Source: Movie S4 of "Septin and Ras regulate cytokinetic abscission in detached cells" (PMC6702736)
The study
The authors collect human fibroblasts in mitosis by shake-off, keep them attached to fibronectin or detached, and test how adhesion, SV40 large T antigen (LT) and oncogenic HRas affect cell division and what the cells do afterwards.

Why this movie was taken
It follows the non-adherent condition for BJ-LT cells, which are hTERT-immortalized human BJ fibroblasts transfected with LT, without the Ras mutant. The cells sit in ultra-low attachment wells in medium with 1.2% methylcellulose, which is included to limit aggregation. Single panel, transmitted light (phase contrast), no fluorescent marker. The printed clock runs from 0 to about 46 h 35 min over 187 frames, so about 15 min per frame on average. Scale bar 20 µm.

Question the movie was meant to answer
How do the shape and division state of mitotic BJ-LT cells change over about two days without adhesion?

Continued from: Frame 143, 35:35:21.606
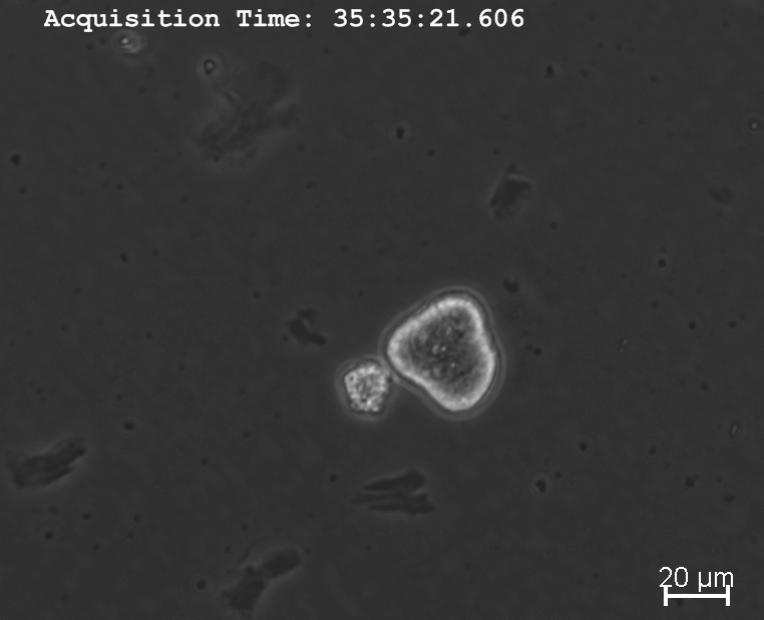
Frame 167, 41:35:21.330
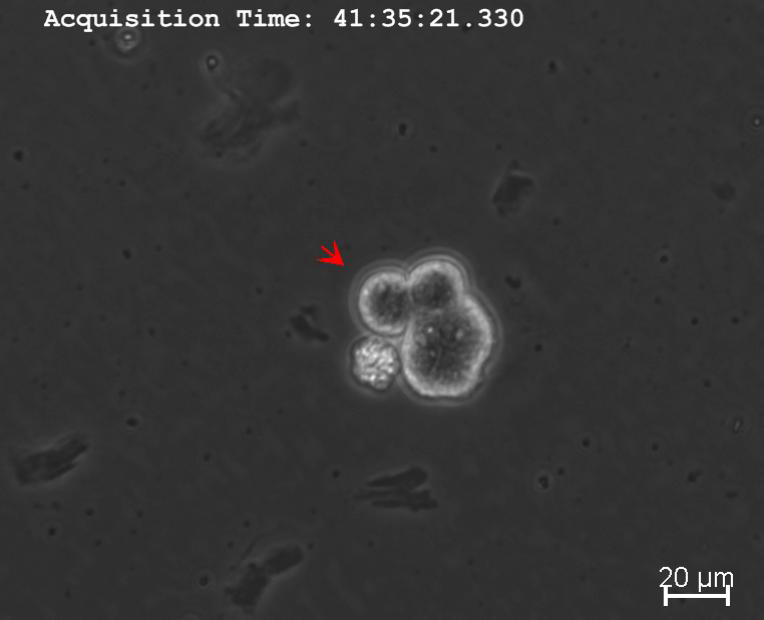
The larger body breaks up into several lobes that stay joined, the strongest sign yet of a cell built by incomplete divisions, though separation is not shown. At 36:20 and 36:35 a straight dark bar about 8 µm long crosses its pointed corner, then disappears. It could be a metaphase plate or a surface fold; DNA is unlabelled. The body stays dented, and by 40:35 it is bent, about 48 µm long, with a deep one-sided notch. Its outline is about 40% larger in area than at 30:50, which suggests growth, though flattening could contribute.

At 40:50 a round lobe about 19 µm wide is sharply set off; by 41:05 it is dim, with blebs at its junction. At 41:20 the body is about 50 µm long with five lobes, each marked by an authors' arrow. By 41:35 two round lobes, roughly 15–19 µm across, sit beside a main body of about 28 by 31 µm.

Lobes left by repeated unfinished cytokinesis would unfold and repack like this; LT-transformed mouse cells in suspension form such chains, then fold (PMC3741384). Multipolar division, uneven cortical constriction or cells adhering closely remain possible.

The granular partner stays unfragmented. Clear gaps at 36:35 and 37:35 mean my "attached" was too firm; any remaining tether is unresolved.

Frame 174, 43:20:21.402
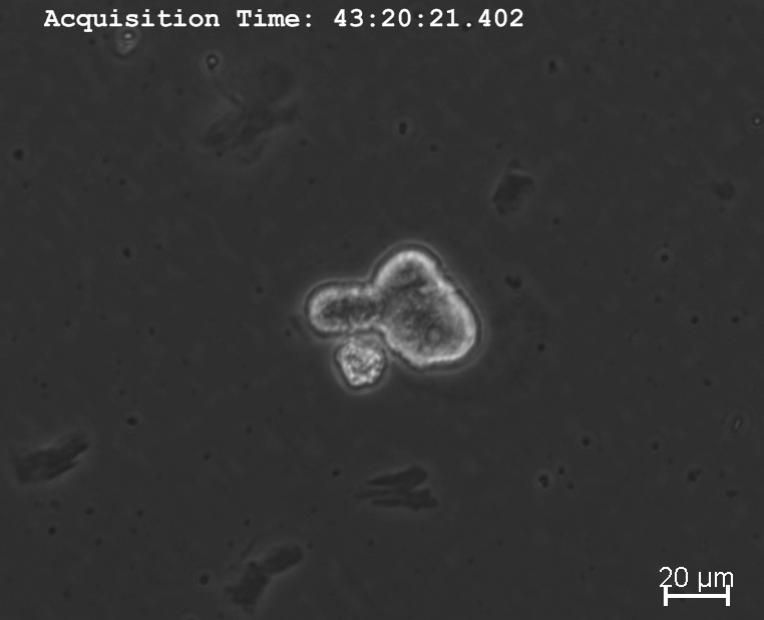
The arrowed outer lobe now behaves like a compartment that enters mitosis and starts to divide, then fails to separate. It stays round from 41:35 to 42:05, about 17 µm wide, while the middle lobe largely merges back into the main body. At 42:05 a dark oblique bar crosses the outer lobe, and a similar dark band lies in the middle lobe. These could be metaphase plates, perhaps in lobes sharing a cell cycle, though DNA is unlabelled. At 42:20 the outer lobe has lengthened to about 23 µm, with a shallow waist and a dark bar toward each end, as expected if chromosomes are separating in anaphase.

By 42:35 a violently blebbing mass lies apart from a bright crescent against the main body, with only thin material between; blebbing of this kind suits furrowing and mitotic exit. By 42:50 a smooth lobe with a granular neck replaces them, and by 43:05 there is a single oval body, as if the furrow regressed or its halves closed up without matrix to help pull them apart.

A burst of blebbing with recovery is an alternative; rapid resealing argues against apoptosis. By 43:20 the oval, about 22 by 15 µm, abuts the main body with no clear boundary, so overlap and cytoplasmic continuity cannot be distinguished. The granular partner remains intact.

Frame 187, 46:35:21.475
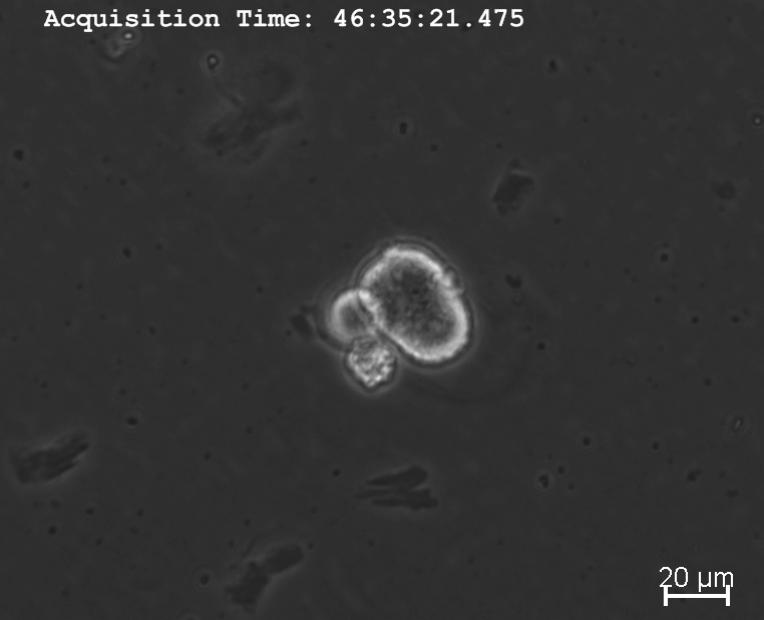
The larger body draws its lobes together and then pinches a new one out, so two days without matrix end with no lasting separation. By 43:50 an upper lobe stands out beside the arm, yet by 44:20 both have merged into one compact body, which by 45:05 is a smooth oval of about 46 by 27 µm. Between 42:50 and 44:20 the group's outlined area falls by about a quarter, so the lobes were probably stacked in depth, or drawn into a thicker body, and not simply fused side by side. A shallow waist at 45:35 becomes, by 46:05, a sharp boundary around a round lobe about 17 µm wide. Cortical actomyosin could have tightened as a band and driven cytoplasm into the lobe, or a folded lobe may be swinging out again.

The arm's disappearance does not weaken the case that it had begun mitosis; it shows only that any division left no separate daughter. At 46:35 the outlines cross, so lobe and body overlap in depth and a connection cannot be judged.

Failed cytokinesis followed by growth and further cycles under LT would explain a large, many-lobed body, but nuclear number and ploidy need a DNA label. Small blebs show an active cortex; the granular partner stays unfragmented.

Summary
On fibronectin, a dividing fibroblast rounds up, furrows with an actomyosin ring, and uses its adhesions to pull the daughters apart. Here the BJ-LT cells kept cortical contractility but had no matrix to pull on. A compact three-lobed group became two joined bodies within about 45 minutes. From about 5:15 the smaller partner turned granular and largely passive, but it never broke up. The larger body stayed active. It bent, blebbed, shortened and re-extended until about 20 h, with brief waists at 6:01 and 11:46 and a separate-looking lobe from 17:16 to 19:31. From about 22 to 29 h it repeatedly formed and relaxed waists. From 30:50 it was broad and rounded, and it enlarged until 40:35. At 41:20 it showed five lobes, each marked by the authors. One lobe elongated at 42:20 with a dark bar toward each end and blebbed violently at 42:35; all had merged by 44:20. A round lobe appeared again by 46:05 and overlapped the main body at the end. Shifting cortical tension and the folding of joined lobes could explain most of these changes, and rotation contributes.

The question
The movie answers this partly. Shape is clear: without adhesion, these cells never spread stably but alternated between rounded, elongated, constricted and, late on, many-lobed forms for two days (0:00, 13:46, 27:20, 41:20). Division state is supported but not settled. The best candidate for a later mitosis is 42:05–43:05, with plate-like bars, an anaphase-like elongation, blebbing and reclosure; a similar bar at 36:20–36:35 may mark an earlier one. No lasting separation was seen, so if these were mitoses, cytokinesis failed. A companion recording of the same condition also shows a two-lobed cell becoming three-lobed by about 28 h and staying joined, whereas a BJ cell without LT remains a simple joined body for 24 h. Without a DNA marker, and with starting cell number uncertain, binucleation and re-entry into mitosis are likely but unproven.

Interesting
1. Waists and lobes came and went within tens of minutes. They could be non-mitotic actomyosin bands, or incompletely separated lobes that fold together and open out. In suspended BJ cells, late furrows resisted regression (PMC5823655), and LT-transformed mouse cells formed chains of lobes that folded (PMC3741384). I cannot choose firmly between these. A membrane label in three dimensions, with myosin II, septin and histone markers every minute, would; a ROCK inhibitor would test contractility.

2. The larger body's outline grew by about 40% in area between 30:50 and 40:35, before the five-lobed stage. LT may permit growth and DNA replication without separation. I have moderate confidence, because flattening, unfolding or a hidden cell could contribute. Volume imaging, a FUCCI reporter and DNA content would test this, compared with cells lacking LT.

3. The partners diverged, and the granular one persisted unfragmented for about 40 h. If they were sisters, unequal inheritance or damage in a failed division could explain it; it could be arrested or dead. Fate divergence is likely, its cause speculative. Tracking chromosomes from shake-off, with caspase and membrane-permeability dyes, would help.

